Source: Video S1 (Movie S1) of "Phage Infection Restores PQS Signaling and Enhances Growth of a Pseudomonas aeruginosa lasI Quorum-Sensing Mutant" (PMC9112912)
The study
The authors ask how quorum sensing, the chemical signalling between bacteria, and infection by phages (viruses of bacteria) affect each other in Pseudomonas aeruginosa strain PA14. They compare wild-type PA14 with a ΔlasI mutant, which lacks the enzyme that makes the signal molecule 3OC12-HSL.

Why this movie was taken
To follow a plaque assay over time on both strains. Ten-fold serial dilutions of JBD44 39*, a mutant of the temperate phage JBD44 with a change in Gp39, a putative tail fibre protein, were spotted on lawns in top agar. The phage's receptor, the O-antigen, is not controlled by quorum sensing. Left: PA14 lawn; right: ΔlasI lawn. The wedge at far left marks the dilution series, with most phage at the wide (top) end. Greyscale images with no fluorescent marker, taken inside a 37°C incubator every 1 h; no clock or scale bar is printed. Many file frames are repeats (about 75 distinct).

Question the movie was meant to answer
How does the appearance of the phage-spotted areas and the surrounding lawn change over time on each strain, and do the two strains differ?

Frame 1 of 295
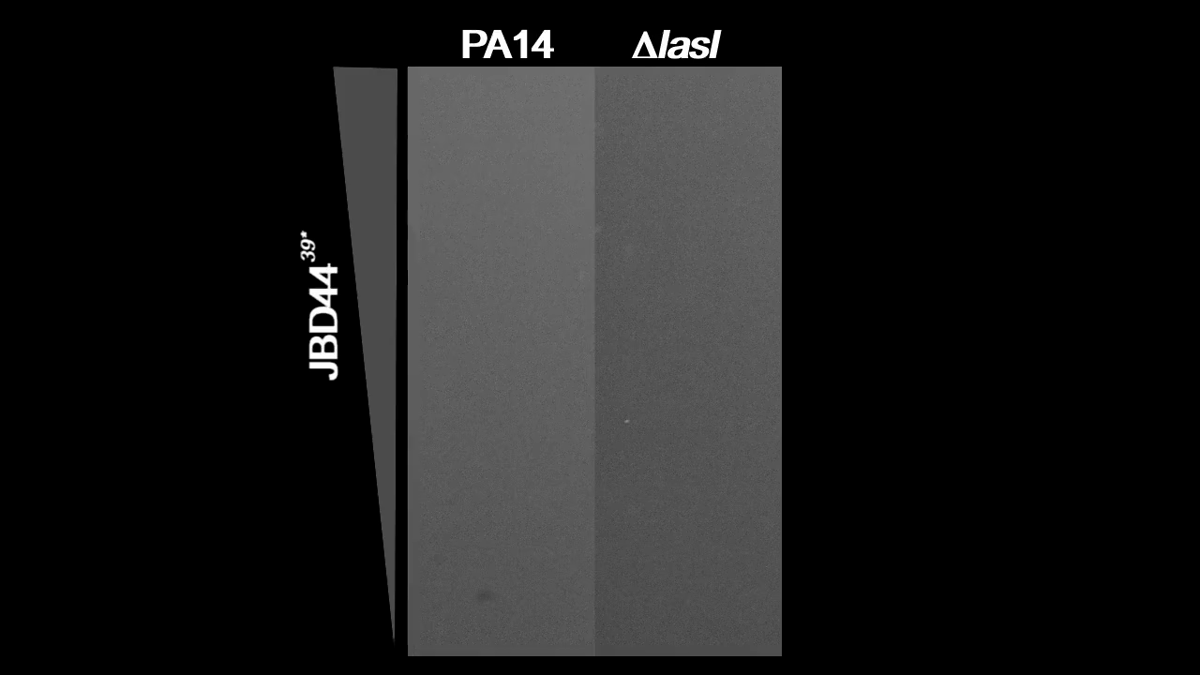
Each lawn is a population of *Pseudomonas aeruginosa* embedded in soft top agar, and phage JBD44 39* has been spotted on it from most concentrated at the top to most dilute at the bottom. As the bacteria divide, their density should make the lawn scatter more light; where phages attach to the O-antigen, replicate and burst cells, the lawn should stay or become clear. JBD44 is temperate, so its infections can also end in lysogeny, with a dormant prophage that protects its host from related phage. Phage-resistant mutants are another possible source of survivors.

In wild-type PA14, LasI makes 3OC12-HSL, which accumulates as cells crowd and, through LasR, switches on many group-behaviour genes. ΔlasI cells cannot make this signal. Because the receptor is not under quorum-sensing control, any strain difference would more likely arise after attachment, in infection outcome, in the survivors or in the physiology of the dense lawn.

For now both lawns look featureless, with no plaques or cleared spots at any dilution. The bacteria are probably still too sparse for lysis to show, so this does not mean infection is absent. The PA14 half is already slightly brighter, but at this stage that probably reflects illumination rather than growth.

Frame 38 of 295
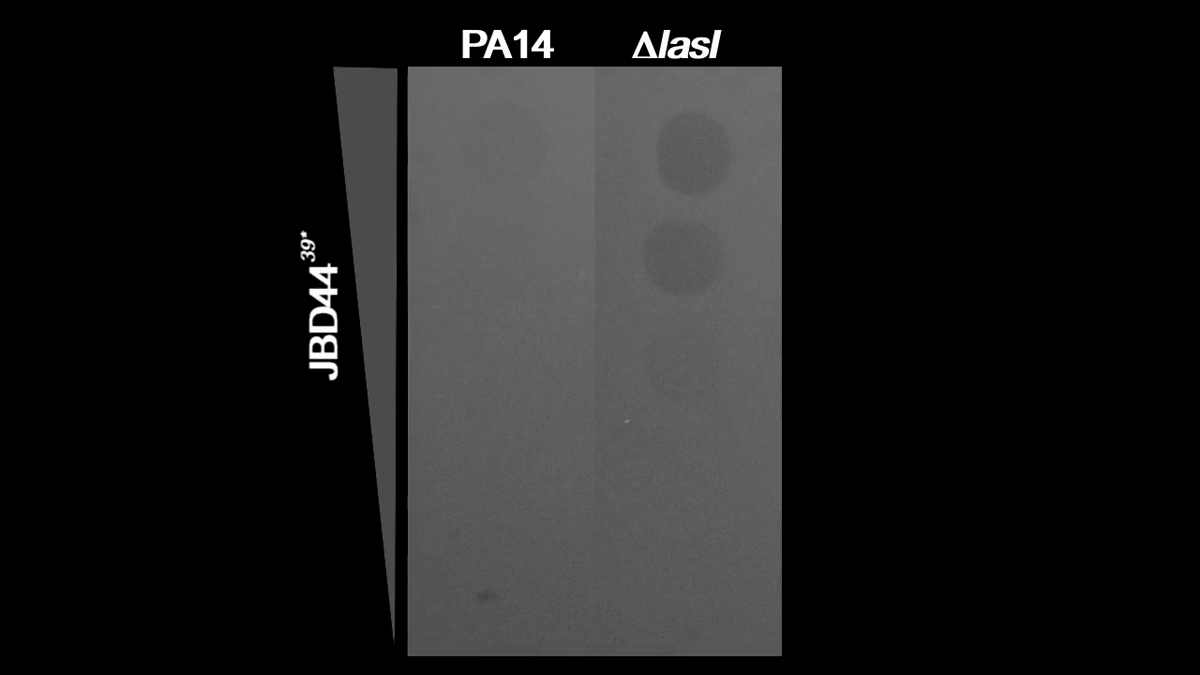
Phage infection has now become visible, first and most strongly on ΔlasI. The ΔlasI cells multiply and their lawn brightens toward the PA14 level, while the bacteria under the most concentrated phage spots fail to thicken. The two strongest spots emerge at about 4 h, the most concentrated one darker, and a third is just becoming discernible by about 6 h. This order fits phage dose: with fewer starting phage, more rounds of infection and bursting are needed before the loss of cells shows. The two strong spots stay close to the lawn's starting darkness, so phage probably lysed the cells before they became dense, rather than clearing a mature lawn.

On PA14 only the most concentrated spot shows, faintly and about 2 h later. Its lawn has hardly brightened, so weak contrast could mean less added growth around the spot, or more survivors within it, including lysogens. The frames cannot separate these, so the faint spot does not establish that PA14 resists infection.

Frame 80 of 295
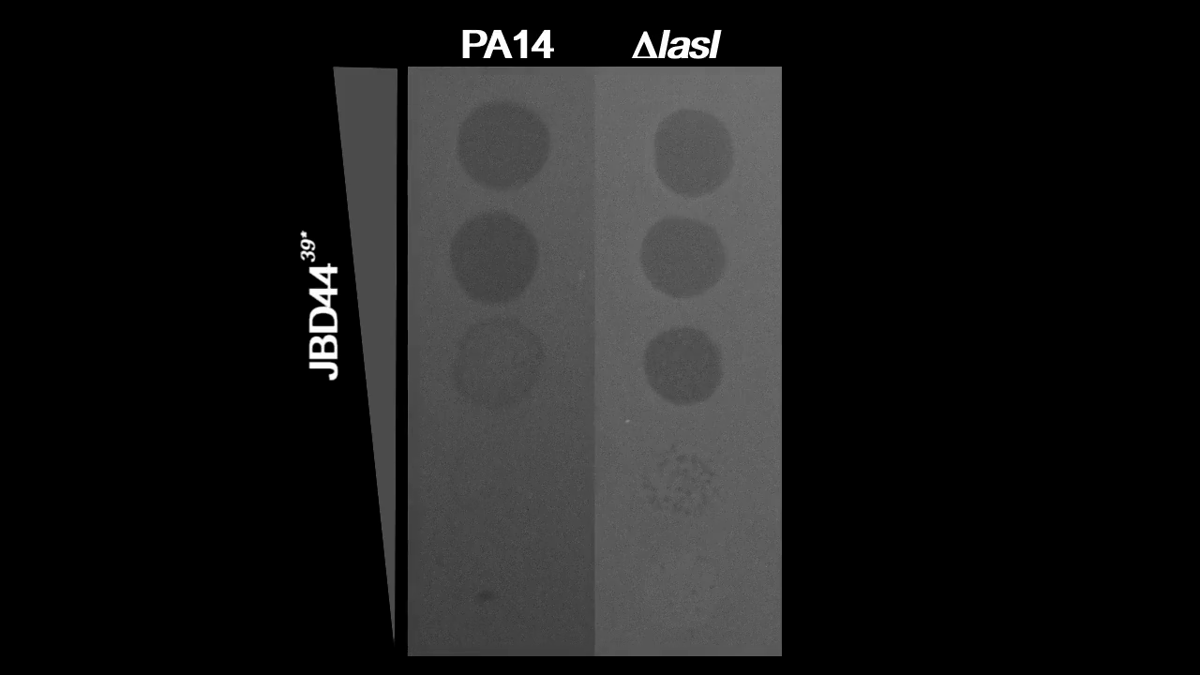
Phage-driven cell loss now shows on both lawns, but PA14 lags ΔlasI by about 2 to 5 h at matching doses, equivalent to one to two ten-fold dilutions. PA14's two most concentrated spots become distinct one after the other, and by about 13 h a third has emerged, faint with a slightly clearer rim. PA14 is therefore clearly susceptible, and its delay probably reflects slower growth of visible contrast, less productive infection or more survivors.

On ΔlasI, the third spot goes from mottled to nearly uniform as local lysis zones merge. The fourth resolves into small separate plaques, each probably founded by one or a few phage whose progeny infect neighbouring cells. The fifth holds only a few faint dark specks, and by 13 h the cells across it already look slightly denser than the lawn. The two strongest spots stop clearing at about 12 h and have just begun to regain density. Spot edges barely move, consistent with short phage diffusion in agar and fewer actively growing hosts as the lawn matures.

The PA14 lawn now looks darker than ΔlasI, but its spots darken too, so lighting or QS-dependent pigment could contribute; this alone does not show fewer cells.

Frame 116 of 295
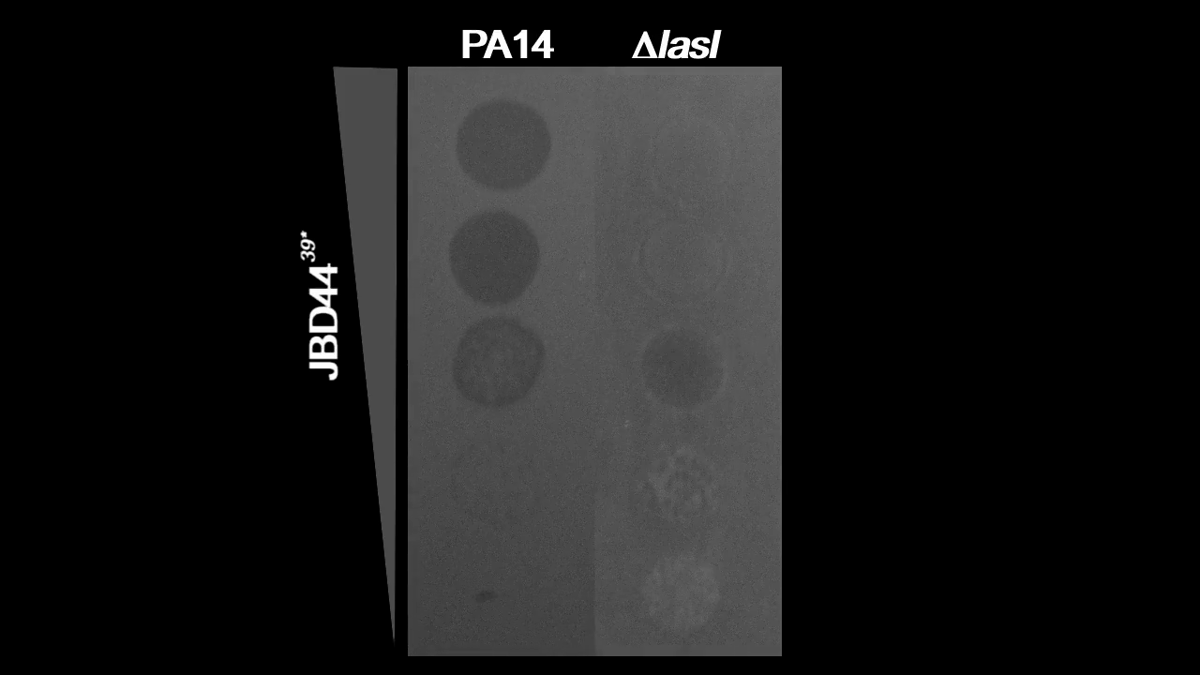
The ΔlasI population is now in a second phase, in which phage-exposed cells recover. From about 13 h the two highest-dose spots gradually fill in, and by about 19 h they nearly match the lawn except for thin rims. Survivors, either lysogens or resistant mutants, are probably regrowing. The third spot still looks dark, though it starts to fill and its edge softens, so recovery of the cleared spots follows phage dose, perhaps because heavy infection produced lysogens earlier.

Regrowth alone does not explain the weakest infections. The fifth ΔlasI spot brightens as a whole disc, with hardly any clearing beforehand, and then breaks into bright patches. In the fourth, bright areas grow between plaques that are still dark. Cells there may feed on lysed neighbours or escape a growth limit. In other work, PA14 ΔlasI colonies autolyse (PMC12032407). One proposed trigger is the PQS precursor HHQ, which lasR mutants overproduce (PMC3364869) and whose accumulation causes prophage-driven lysis in a PAO1 pqsL mutant (PMC10250642). Infection might relieve such a block. The lawn around the top spots also dims from about 17 h, possibly from decline, though lighting flickers.

PA14 shows no such recovery: its top spots stay clear, its third sharpens with a mottled centre, and a fourth is barely emerging.

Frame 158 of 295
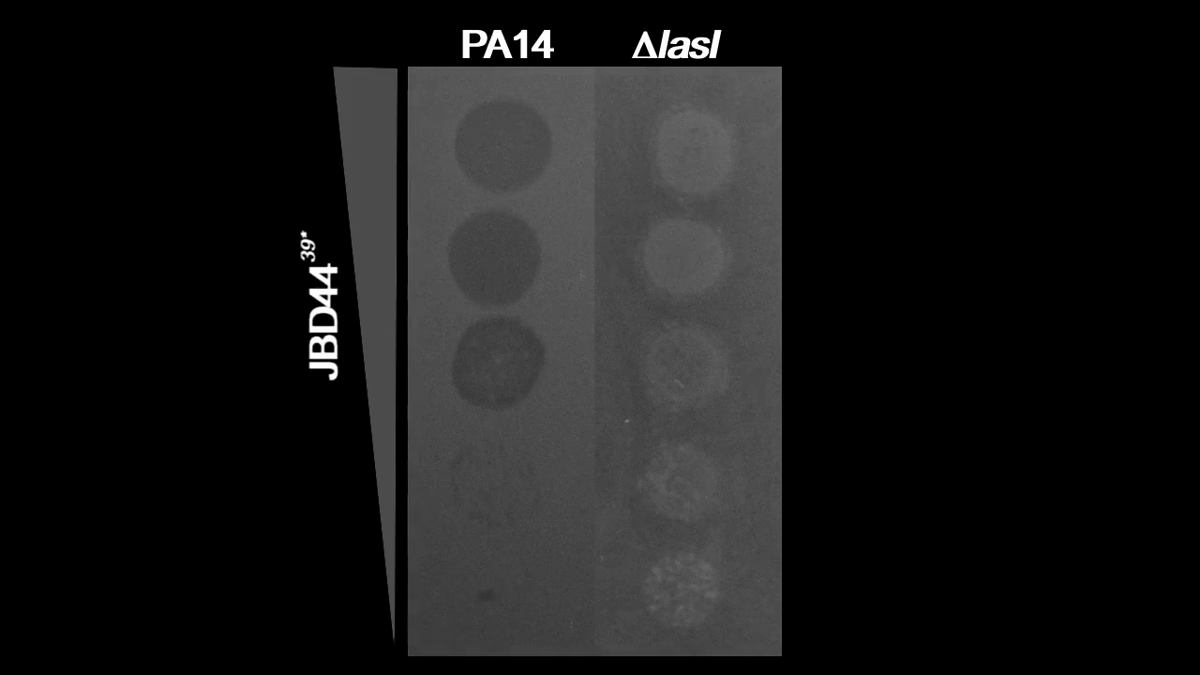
Phage-exposed ΔlasI cells no longer just recover; they now stand out above the untreated lawn of their own strain. The two highest-dose spots pass lawn brightness at about 20 h and are clearly brighter by 26 h. The third, still dark at 19 h, passes it last, at about 24 h, brightening first in a ring just outside the cleared area and keeping a mottled centre. That ring suggests that cells reached by phage spreading from the spot also gain. The low-dose spots stay bright and patchy.

Simple refilling by survivors would explain a return to lawn level. In the top two spots, the overshoot comes mostly from the surrounding lawn dimming while the spots hold their brightness, which suggests persistence more than extra growth. The ΔlasI lawn around them now looks slightly darker than PA14's, consistent with autolysis, though lighting flickers. Lysogens or other survivors may have escaped that autolysis, perhaps by restored PQS signalling or by mutation; the images cannot tell which. The first faint dark holes also appear inside the top spot.

On PA14, the second spot stays strongly clear and the third darkens further, so lysis there probably continues. The most concentrated spot has begun to lose contrast, the first hint of sparse regrowth. The fourth deepens only slightly.

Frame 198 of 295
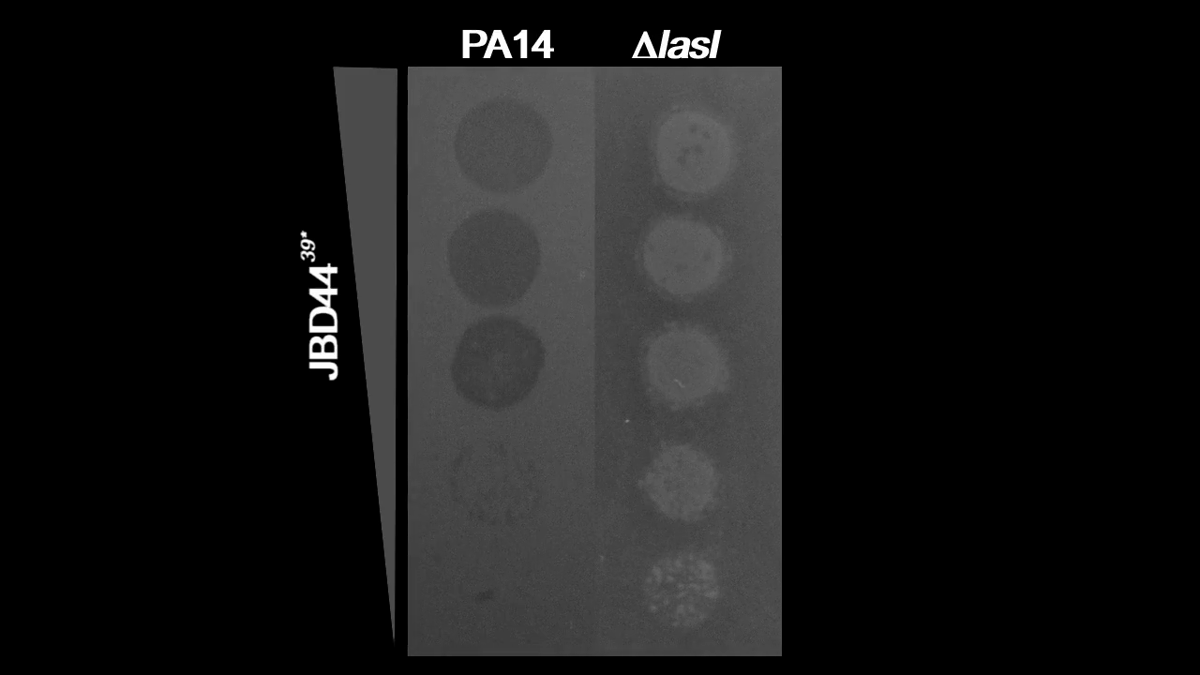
Survivor cover on ΔlasI now extends through the infected areas at lower phage doses. Between about 26 and 32 h the third spot fills its mottled centre and gains a scalloped rim beyond the originally cleared disc, and the bright patches of the fourth merge into a nearly continuous disc. The fifth stays punctate, probably because its few infection sites remain separate. With the untreated ΔlasI lawn still dim around them, this supports better growth or persistence of phage-exposed cells, whether lysogens or mutants.

That advantage is not uniform. Small dark holes sharpen and enlarge within the dense top spot, with fainter ones in the second. Cells there may be autolysing, since PA14 ΔlasI colonies elsewhere develop many small lysis holes (PMC12032407), or being lysed by phage variants that overcome prophage immunity; the images cannot distinguish these.

PA14's three strong spots remain darker than their lawn, without ΔlasI-like overgrowth, but they are diverging by dose. The most concentrated loses roughly a quarter of its contrast and is palest in its interior, so sparse regrowth is likely; the second fades slightly; the third still darkens, so lysis there probably continues. The fourth stays faint, though its small dark pits deepen.

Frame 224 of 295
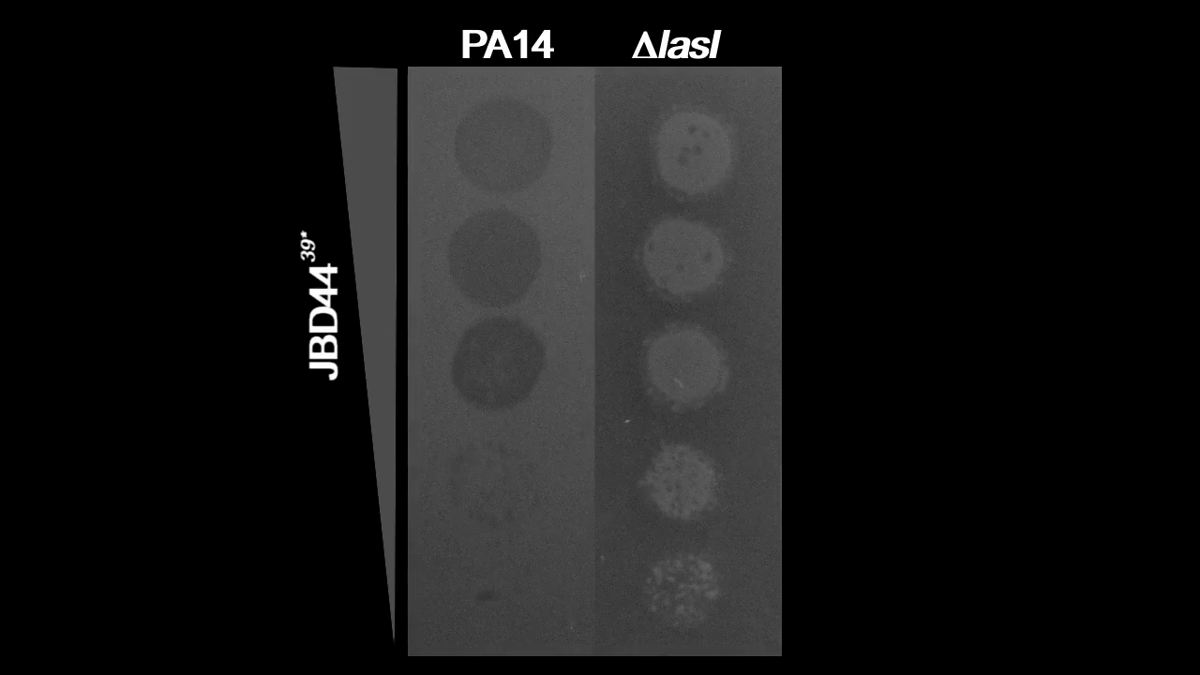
Survivors still dominate the infected ΔlasI areas while the untreated ΔlasI lawn darkens further. From about 32 to 37 h this lawn loses brightness relative to PA14's by a similar amount beside the upper and lower spots, and it also falls relative to the survivors. Lighting shifts can change one half without the other, so the comparison with PA14 is weak evidence; the growing gap between survivors and their own adjacent lawn is better support for cell loss, probably by autolysis. In other work, PA14 ΔlasI colonies lose viable cells between 24 and 48 h (PMC12032407). The bright areas thus look increasingly like survival within a failing population.

Cells within the survivor population are also being lost locally. The holes in the top spot deepen in place, and those in the second become distinct; this fits either autolysis or phage variants spreading from rare founders. Gaps also sharpen in the fourth spot, whose near-continuous cover does not last, and the fifth's patches become sparser.

PA14's top spot fades only slightly more, most likely through sparse regrowth, and its third reaches its strongest contrast. The fourth keeps its faint dark pits unchanged. No bright survivor population appears.

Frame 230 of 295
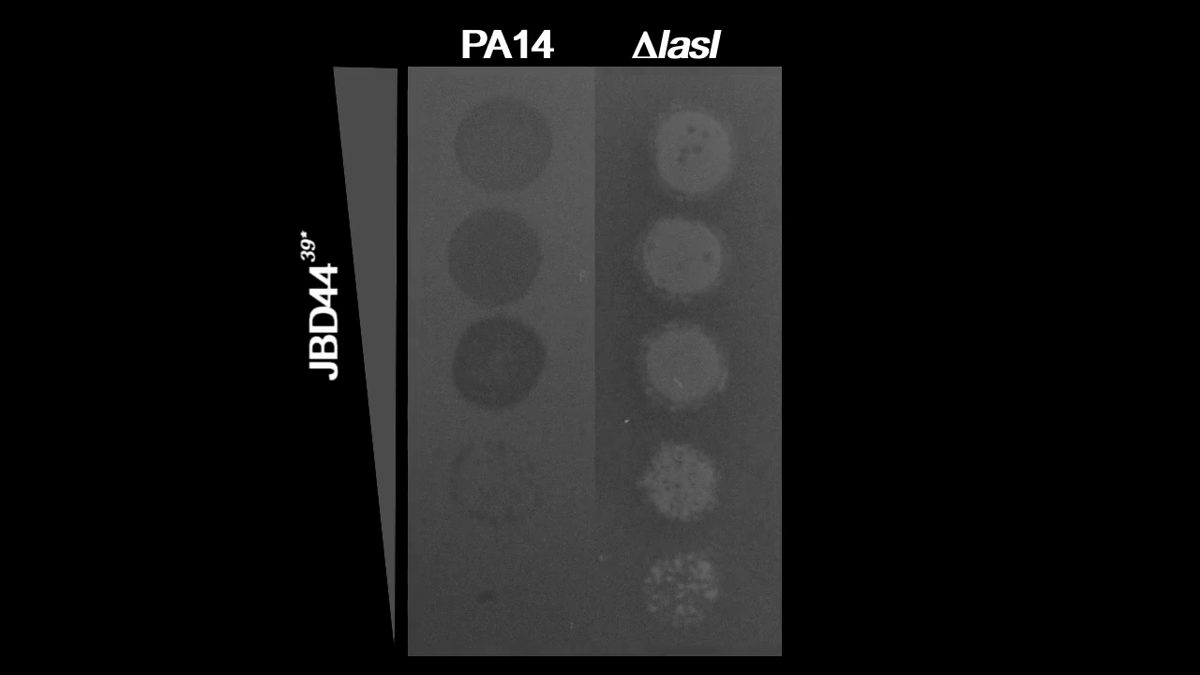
The infected populations show no new biological phase over this single hour. On ΔlasI, survivors still outlast the surrounding lawn in all five spots, with the two weakest remaining gapped and patchy. The holes in the top two spots stay at the same sites and most keep their depth, so survivors are not clearly refilling them.

The whole ΔlasI half brightens in one step, survivors and untreated lawn together and by about the same amount, while PA14 does not change. Lysed cells could not be replaced so fast, or equally inside and outside the infected areas, so this is an imaging shift confined to one half. It lifts the lowest part of the ΔlasI lawn slightly above PA14's and shows that a single comparison between the strains says little about cell number. The contrast between survivors and their own neighbouring lawn barely changes, and it remains the better sign of local cell loss. The lawn around the upper ΔlasI spots still looks darker than PA14's.

PA14's top three spots stay clear without bright overgrowth, and its fourth keeps the same faint mottling, so nothing there suggests new lysis or regrowth.

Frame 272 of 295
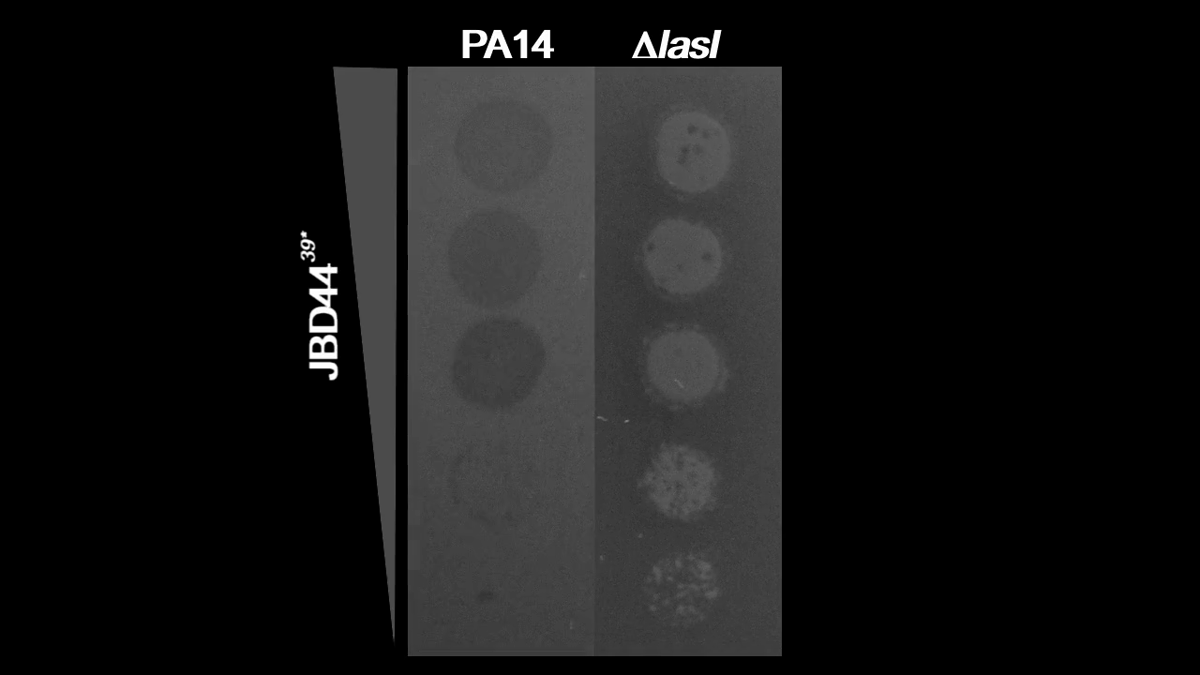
Survivors persist in the infected ΔlasI areas while the whole ΔlasI half darkens. From about 38 to 45 h the untreated lawn becomes darker than PA14's well down toward the lower spots, and the difference lasts through several brightness shifts. The survivors dim almost as much, so their lead over the lawn grows only slightly. Continued autolysis of the lawn is plausible, but a general decline that includes survivors, or a lighting change across this half, would look similar. The lawn is now also darker than when it was seeded, which loss of cells alone should not produce, so pigment or lighting probably contributes.

Survivors are not uniformly protected. The main holes in the second spot deepen further at fixed sites, those in the top spot stay sharp, and the fifth's patches thin out. Local autolysis or immunity-escaping phage remain possible.

On PA14, the two highest-dose spots slowly fade toward lawn brightness, the top one furthest, while the third stays clearest and has itself just begun to weaken. The PA14 lawn does not thin steadily, and this dose order suggests sparse survivor growth, possibly lysogens. Unlike on ΔlasI, no survivors overtake the surrounding lawn.

